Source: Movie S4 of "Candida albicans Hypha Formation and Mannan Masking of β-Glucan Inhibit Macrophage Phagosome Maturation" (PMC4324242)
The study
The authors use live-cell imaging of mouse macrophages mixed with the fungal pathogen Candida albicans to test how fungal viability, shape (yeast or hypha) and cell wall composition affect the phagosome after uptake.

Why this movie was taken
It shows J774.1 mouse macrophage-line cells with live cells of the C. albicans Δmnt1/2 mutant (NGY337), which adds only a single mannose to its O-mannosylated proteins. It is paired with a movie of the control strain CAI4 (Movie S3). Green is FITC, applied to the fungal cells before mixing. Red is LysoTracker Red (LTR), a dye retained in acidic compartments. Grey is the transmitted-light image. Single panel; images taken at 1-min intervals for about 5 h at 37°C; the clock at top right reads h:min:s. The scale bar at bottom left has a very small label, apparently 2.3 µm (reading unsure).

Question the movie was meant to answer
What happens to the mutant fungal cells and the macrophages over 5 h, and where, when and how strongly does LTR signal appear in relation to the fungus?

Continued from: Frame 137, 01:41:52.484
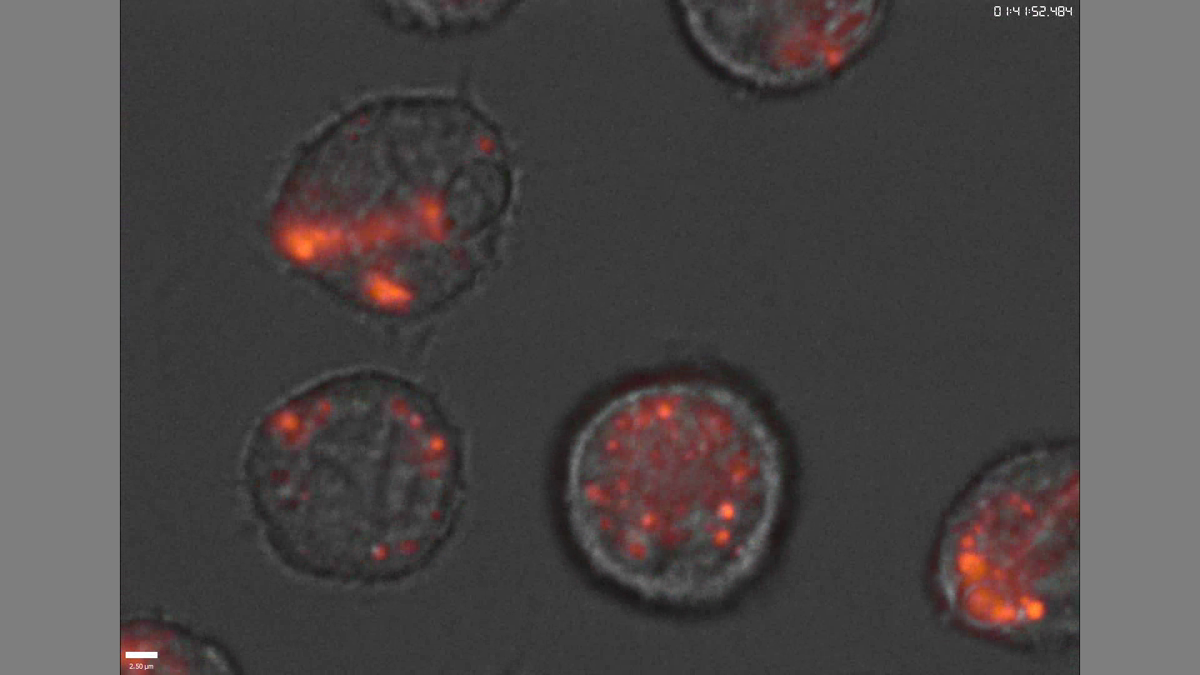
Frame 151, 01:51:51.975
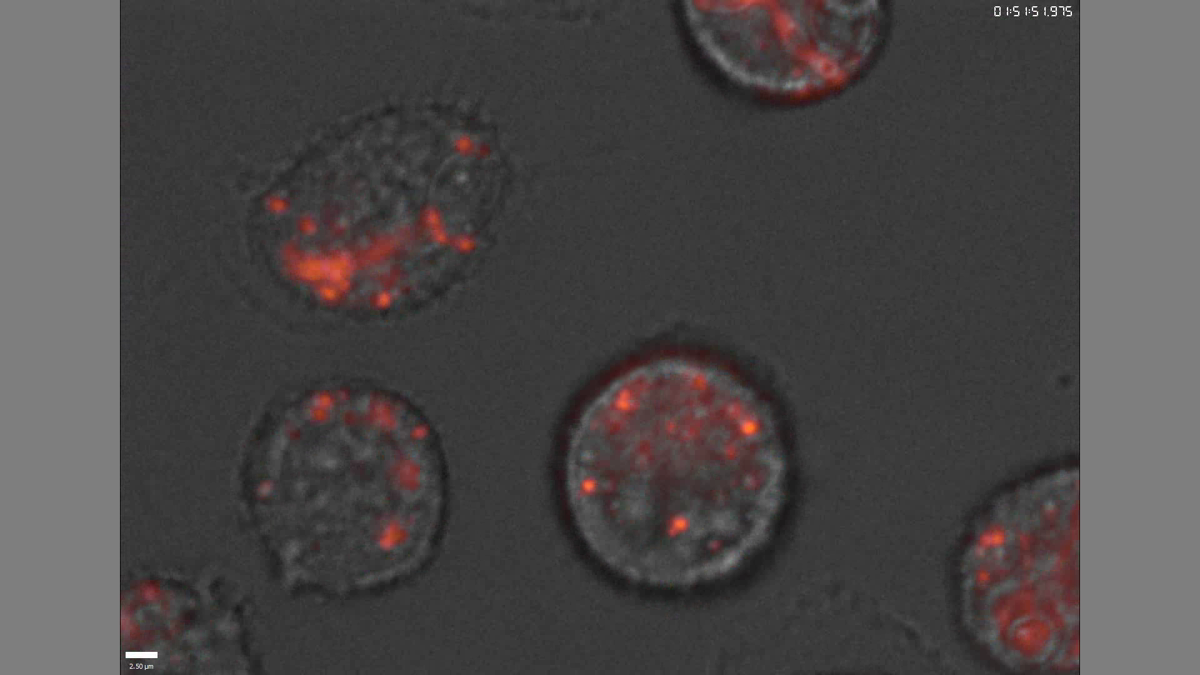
The upper macrophage flattens around its yeast while its acidic rod persists, still about 12-13 µm long and ending beside the phagosome. The rod looks narrow again at about 1:50, so its earlier broadening was mostly focal and not lysosomes dispersing. The cluster at the lower margin breaks into puncta and partly joins the rod's far end, as mobile lysosomes would. At the phagosome, LTR forks into a few puncta along the edge, and the yeast's faintly visible compartment still lacks a ring. With no lengthening for another ten minutes, an actively growing germ tube becomes less likely, though an arrested one is not excluded.

The lower-right macrophage shows broad, curved LTR signal at about 1:45-1:48, and now LTR surrounds and partly fills a rounded compartment roughly 4 µm wide. This strengthens the case for an acidic vacuole or phagosome, but without FITC its cargo is unknown. The macrophage at the upper edge now shows branching LTR strands beside clear internal outlines, possibly lysosomes pressed around large vacuoles or phagosomes.

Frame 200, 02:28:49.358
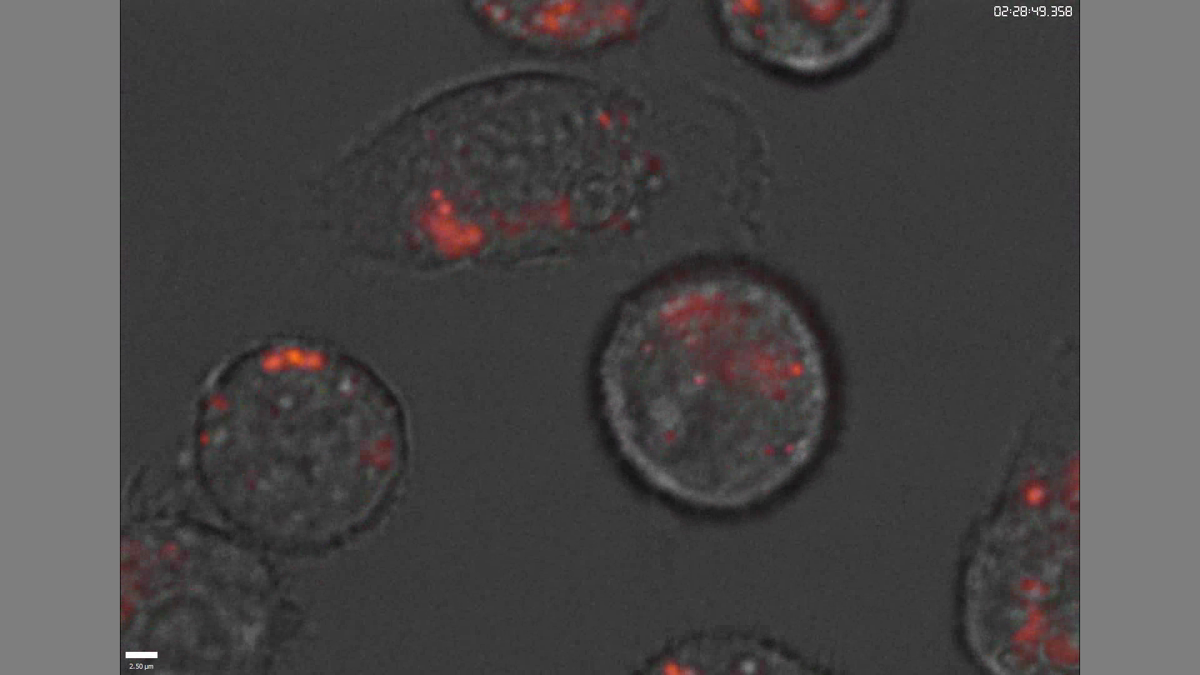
The upper macrophage repolarises and migrates with its yeast, while its acidic line loses its rod form. The line curves along the lower margin by about 2:04, then breaks into clusters and puncta by 2:10-2:23. This favours lysosomes gathered along microtubules over a stiff germ tube, though a tilted or out-of-focus one is not excluded. From about 2:15 the cell sends out a narrow, pointed process, which gives way to a broad, thin lamella by 2:29, probably driven by branched actin. The phagosome moves roughly 8 µm in the last six minutes. Most LTR now sits in a cluster toward the rear, with a faint strand reaching the yeast's compartment, which still lacks an LTR ring. No hypha is evident.

The upper-edge macrophage, apparently the one that swallowed the pairs, becomes crowded with large, very bright LTR-positive bodies at about 2:08-2:20, which fade by 2:29. Strongly acidic compartments have accumulated there, but no fungal outline can be matched to them. A free FITC-labelled fungus passing at the edge of view at 1:56 and 2:06 is still bright, so label loss in swallowed yeast is not general bleaching.

The lower-right macrophage's rounded body keeps LTR in and beside it at 2:11, but its interior looks dark at about 2:21.

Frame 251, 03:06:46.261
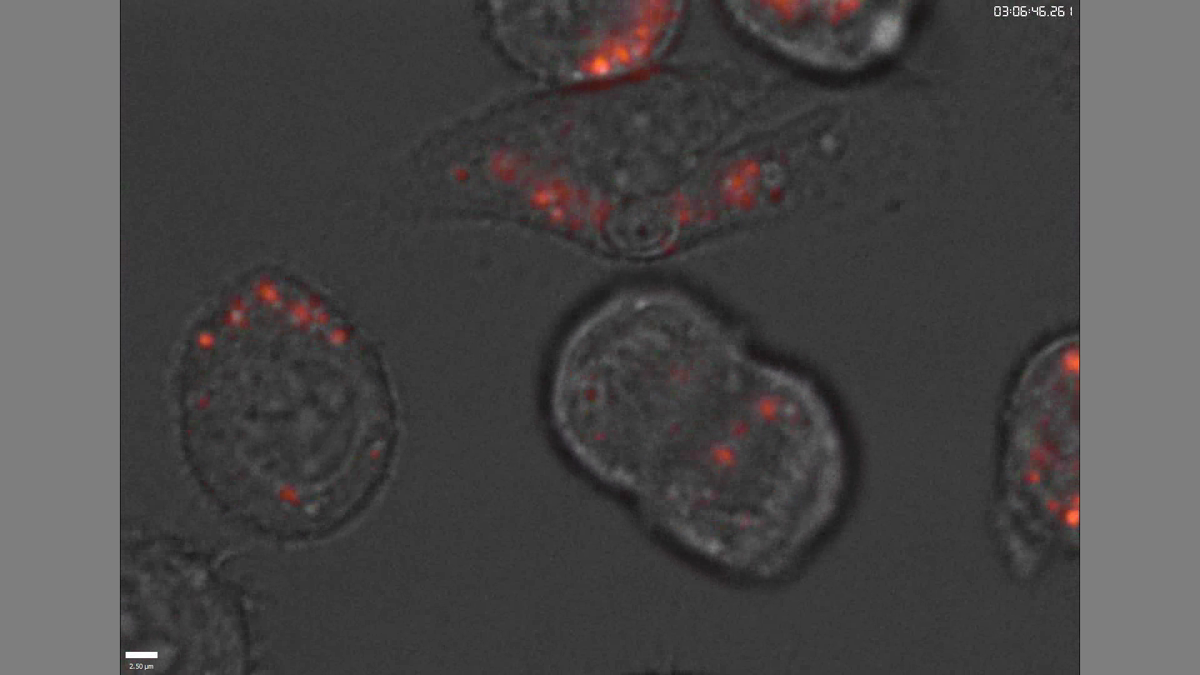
Live fungus now shows as hyphal growth in two macrophages, while a third divides. In the yeast-bearing cell a narrow, parallel-sided tube with a rounded tip runs from the yeast's side into the cell's pointed end from about 2:52. It is most probably a germ tube, its new wall lacking FITC. Its tip lies about 14 µm from the yeast's centre at 2:52 and about 15 µm at 2:58. The tube itself is LTR-negative, and acidic puncta lie beside it and on the yeast's other side, where the old LTR line ran, so that line was not this tube. Faint LTR lies over the yeast between about 2:48 and 3:01 without a ring. The cell's lamella withdraws, the yeast moves back roughly 13 µm by 2:42, then forward again.

From about 2:37-2:40 a blunt, LTR-negative rod also pokes from the edge of the upper neighbour, apparently the cell that swallowed the pairs, and swings in and out of focus. It is probably a hypha pushing outward from inside.

The dividing macrophage stays rounded, as animal cells do in mitosis, and furrows at about 3:05 into two similar lobes, probably by an actomyosin ring. LTR-positive organelles lie in both, unevenly, and no fungus is visible in either. In J774.1 cells, failed division usually involves a hypha spanning the daughters (PMC3430961).

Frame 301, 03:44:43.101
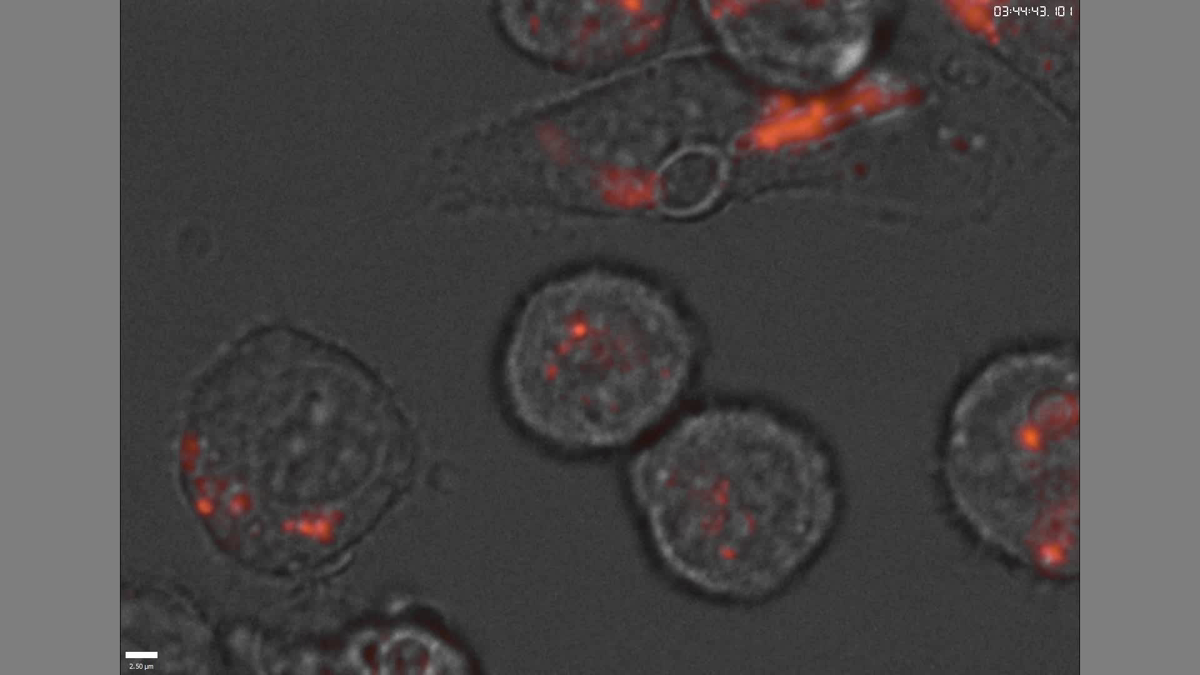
The captured fungus's hypha stops lengthening and then becomes strongly LTR-positive. Its tube, still LTR-negative, extends until its tip lies about 18 µm from the yeast's centre at 3:13 and about 19 µm at 3:20-3:25, an average near 0.2 µm per minute since it was first seen, and it pushes out the macrophage's tip. From about 3:32 paired lines run from the yeast to that tip; LTR first dots this path, fills a continuous rod along it by about 3:38, and is still brightening at 3:44. The hypha's compartment may have acidified by lysosome fusion. Alternatively, the hyphal cell itself became permeable to LTR, which in similar imaging accompanied growth arrest and fungal death (PMC11482207). One plane cannot separate dye around the hypha from dye inside it. The rounded mother cell stays LTR-poor, with LTR at both ends.

The upper neighbour's hypha, LTR-negative, goes from about 5 µm of visible length at 3:16 to 8-9 µm by 3:38-3:40, then foreshortens; tilt makes its growth rate uncertain, and one plane cannot show whether it has pierced the membrane.

The dividing macrophage separates into two daughters by about 3:12; they briefly ruffle, then round up beside each other.

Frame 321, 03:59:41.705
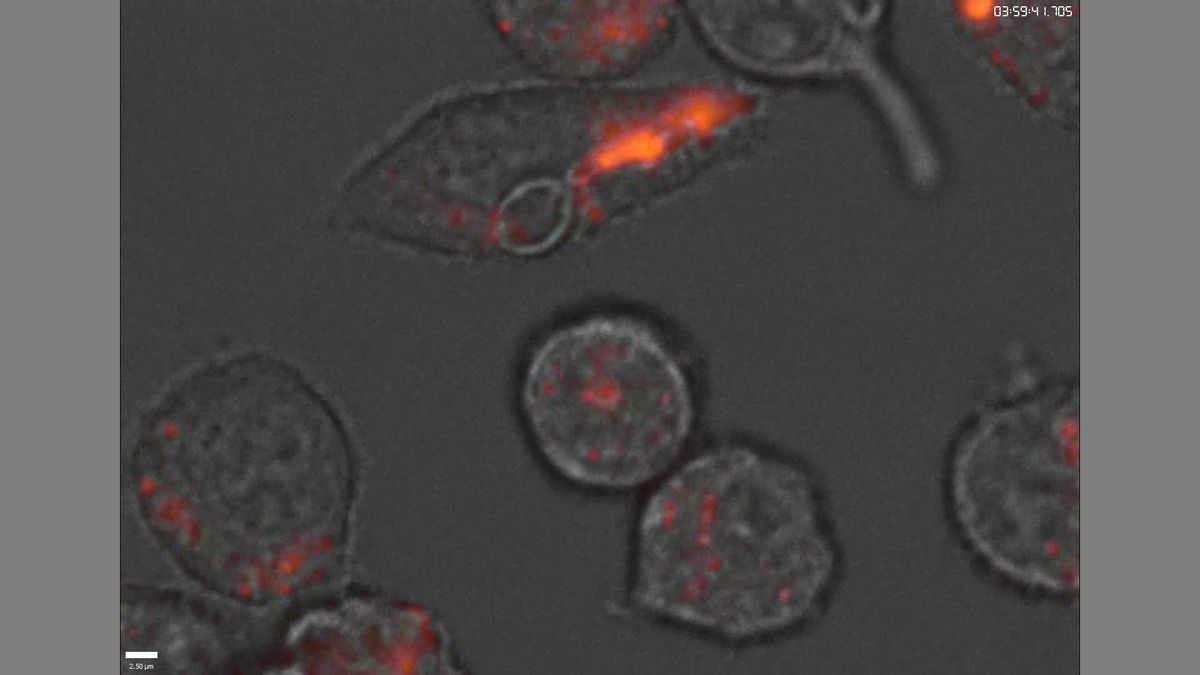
The yeast-bearing macrophage carries yeast, hypha and acid signal away as one unit. It withdraws its trailing lamella by about 3:50, and the fungus travels roughly 13 µm toward the opposite, broad front. LTR keeps brightening along the hypha to a plateau, over roughly 12-15 µm, while a thin neck joins the yeast wall to the rod and the cell's trailing tip fits closely around the far end. The hypha no longer lengthens, so growth is arrested or very slow; either an acidic phagosome wraps it or LTR has entered it. The rounded mother cell remains without an LTR ring, and LTR on its other side thins to puncta.

The neighbouring macrophage's hypha swings back into view by 3:47-3:50, LTR-negative and about 9-11 µm long by the end; tilt obscures its growth rate. Its base meets a small rounded outline at the macrophage's edge, possibly its parent yeast.

The lowest macrophage shows two rounded, thick-rimmed bodies of yeast size side by side at about 3:54, probably swallowed yeast, with LTR between and beside them. No FITC confirms their identity.

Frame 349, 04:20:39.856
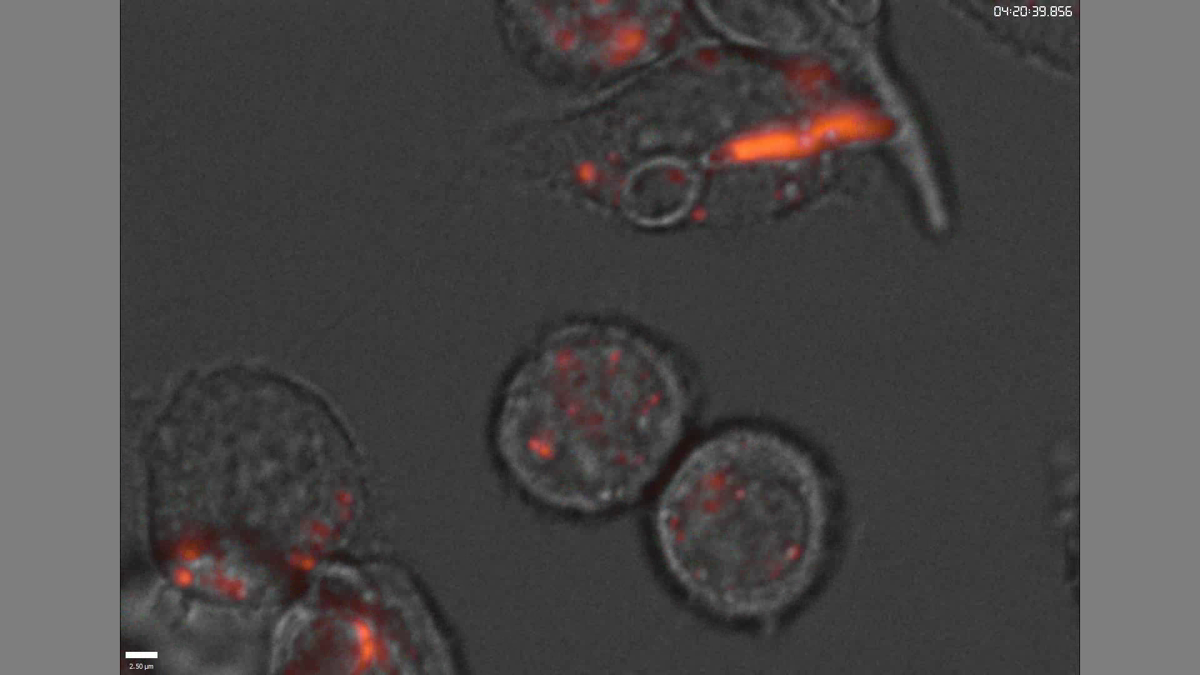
The yeast-bearing macrophage reverses direction and hauls its fungus about 10 µm toward the neighbour's hypha. The yeast's wall tapers into a narrow neck that meets the LTR rod, and yeast and hypha move and turn together, as one fungal cell would. The rod is still about 13-15 µm long and uniformly bright, so the hypha has not grown for roughly an hour. That fits containment in an acidic phagosome or a dying hyphal compartment that has taken up LTR. The round mother portion still lacks an LTR ring.

The neighbour's LTR-negative hypha reaches about 14 µm visible length, probably growing, though tilt contributes. As the macrophage meets it, the two hyphae cross in projection, and a thin lamella spreads more than 10 µm past the neighbour's by about 4:13, shrinks to a ruffled tuft near its tip by 4:16, and is gone by 4:20. This was probably actin-driven probing, with no completed engulfment.

In the lowest macrophage, LTR brightens around the yeast-like bodies, suggesting acidic compartments there, but overlap with out-of-focus cells limits the reading.

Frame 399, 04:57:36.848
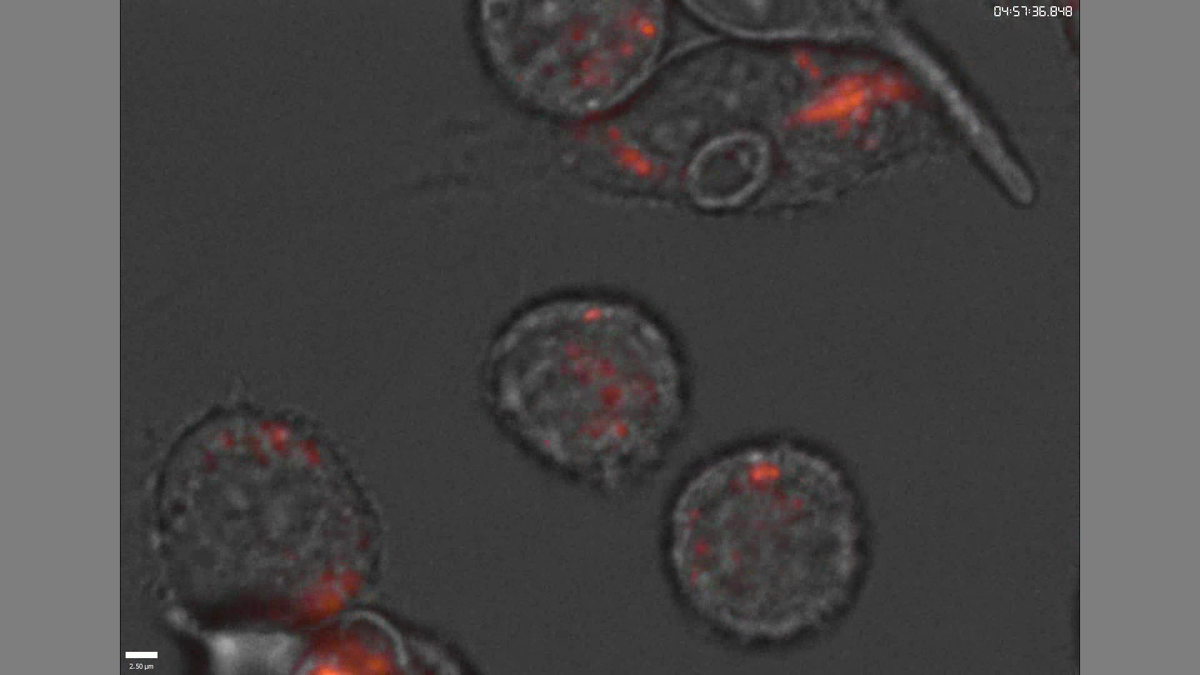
The acid signal along the captured hypha fades and loses its sharp form late in the film. The LTR rod stays bright and moves with the yeast until about 4:42, dims by 4:45-4:51, and is now a frayed, branching streak about 8-11 µm long, separated from the yeast. The yeast's wall looks like a closed oval, and the hyphal walls and neck can no longer be followed, so the hypha has tilted out of focus or its compartment has changed. Loss of acidity from the phagosome, as happens in other macrophages when hyphae stretch and damage its membrane (PMC6134096), would also dim LTR; rupture is not shown here. No LTR ring ever forms around the yeast.

The neighbour's LTR-negative hypha swings outward and shows about 17 µm of length, probably through slow growth plus tilt; the macrophage beside it does not engulf it.

At lower left, a broad, out-of-focus body sweeps across a rounded macrophage around 4:37-4:42. It is far wider than a hypha and is probably another macrophage riding over it. Beside it, the lowest macrophage's LTR becomes the brightest in view. The two daughter macrophages part by about 4:45 and stay rounded and intact.

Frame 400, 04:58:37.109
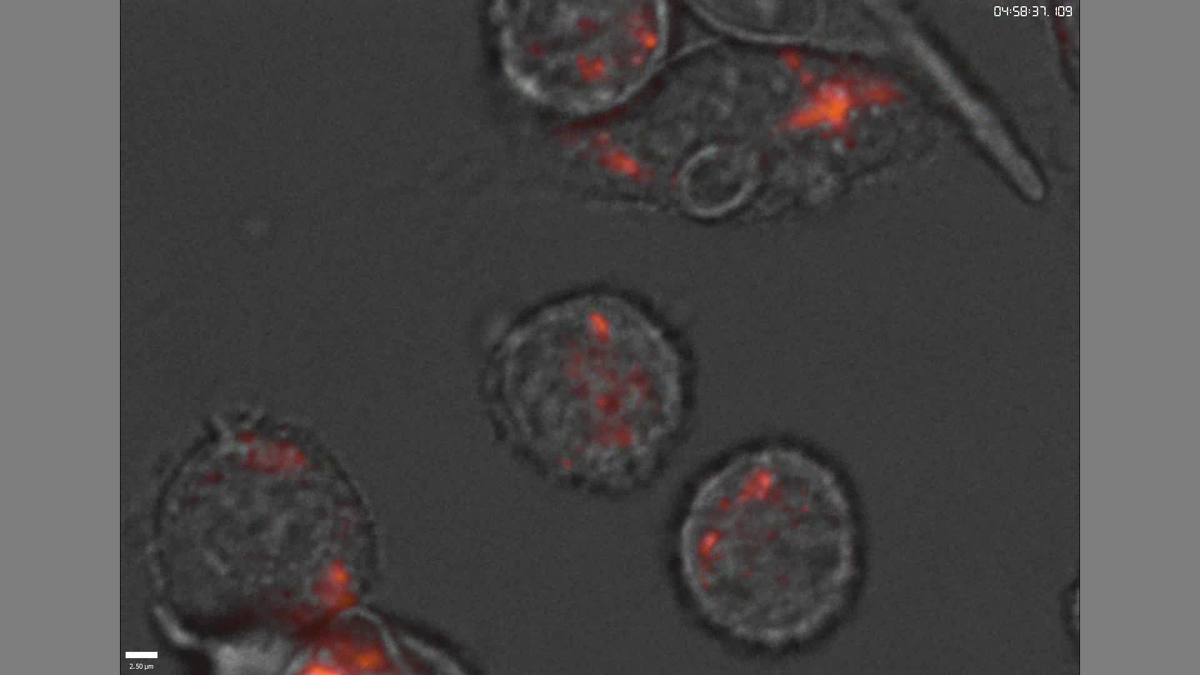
The yeast-bearing macrophage still holds its fungus in a compartment without an LTR ring, and this minute brings only small rearrangements. The LTR-positive streak along the hypha's former path gathers into a brighter, branched knot, still a few micrometres from the yeast. A second acidic cluster stays on the other side. Reshaping this fast suits mobile lysosomes around the fungus better than dye held inside a rigid hypha, though tilt could contribute.

The yeast moves about 1 µm, and its wall now looks open or faint on the side facing the knot, where the neck had joined it. The hyphal walls cannot be traced in this plane, so the fate of the hypha, intact, dead or collapsed, remains open.

The neighbour's LTR-negative hypha has its tip about 1 µm farther out, more than typical growth in a minute, so movement or tilt probably contributes. The macrophage beside it makes no visible attempt to engulf it. The two daughters stay rounded and intact while their acidic vesicles shuffle.

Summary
Macrophages find yeast by ruffling and migrating, engulf them, and normally acidify the phagosome by fusing it with endosomes and lysosomes. Here, LTR-positive organelles begin as scattered puncta, with all visible yeast outside (0:00). Early probing fails and the first pair drifts away. One macrophage takes in a budding yeast by 0:34; another takes up a second pair by 0:40 and more yeast by 0:50. Each swallowed fungus loses FITC within a minute or two while free yeast stay bright, so bleaching is excluded; acid quenching is likely, though focus contributes (FITC briefly returns at 1:16).

From 1:17 the first macrophage shows an LTR rod about 13 µm long on one side of its yeast, without visible fungal walls; it breaks up by 2:23. From 2:52 an LTR-negative germ tube is visible on the other side. It grows until about 3:20, stops, and between 3:32 and 3:47 becomes filled or wrapped with LTR, which fades after 4:45. From 2:37-2:40 an LTR-negative hypha pokes from the cell that apparently took up the pairs and reaches about 17 µm. An uninfected-looking neighbour divides (about 3:05-3:12).

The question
The movie answers partly. Mutant fungi are taken up and at least two form hyphae. In one macrophage the hypha stays contained to 4:58 and becomes strongly LTR-positive about 3 h after uptake, soon after it stops growing, while the rounded mother cell never gains a stable LTR ring. The projecting hypha stays LTR-negative. Two other macrophages show LTR around yeast-sized bodies that FITC does not identify. In Movie S3 (CAI4), hyphae are more numerous and longer, and I saw no hypha filled with LTR there. This is consistent with the wall change favouring acidification, but it is one field each; many phagosomes must be scored.

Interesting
1. The captured hypha arrests, then turns LTR-positive. Either its phagosome acidified or the hyphal cell became permeable to LTR, which has marked fungal death in similar imaging (PMC11482207). Confidence: high for the sequence, low for its cause. Test with a fungal cytoplasmic reporter, LAMP1 and z-stacks.

2. FITC vanishes within a minute or two of uptake in three captures. If this is acid quenching, phagosomes acidify well before LTR gathers. Confidence: moderate, because focus shifts too. Test with a pH-insensitive second wall dye and a proton-pump inhibitor.

3. The earlier rod lay on the yeast's opposite side from the later hypha. It may have been lysosomes aligned on microtubules or a second, unseen germ tube. Confidence: high that the sides differ, low on identity. Test with tubulin and LAMP1 reporters and nocodazole.

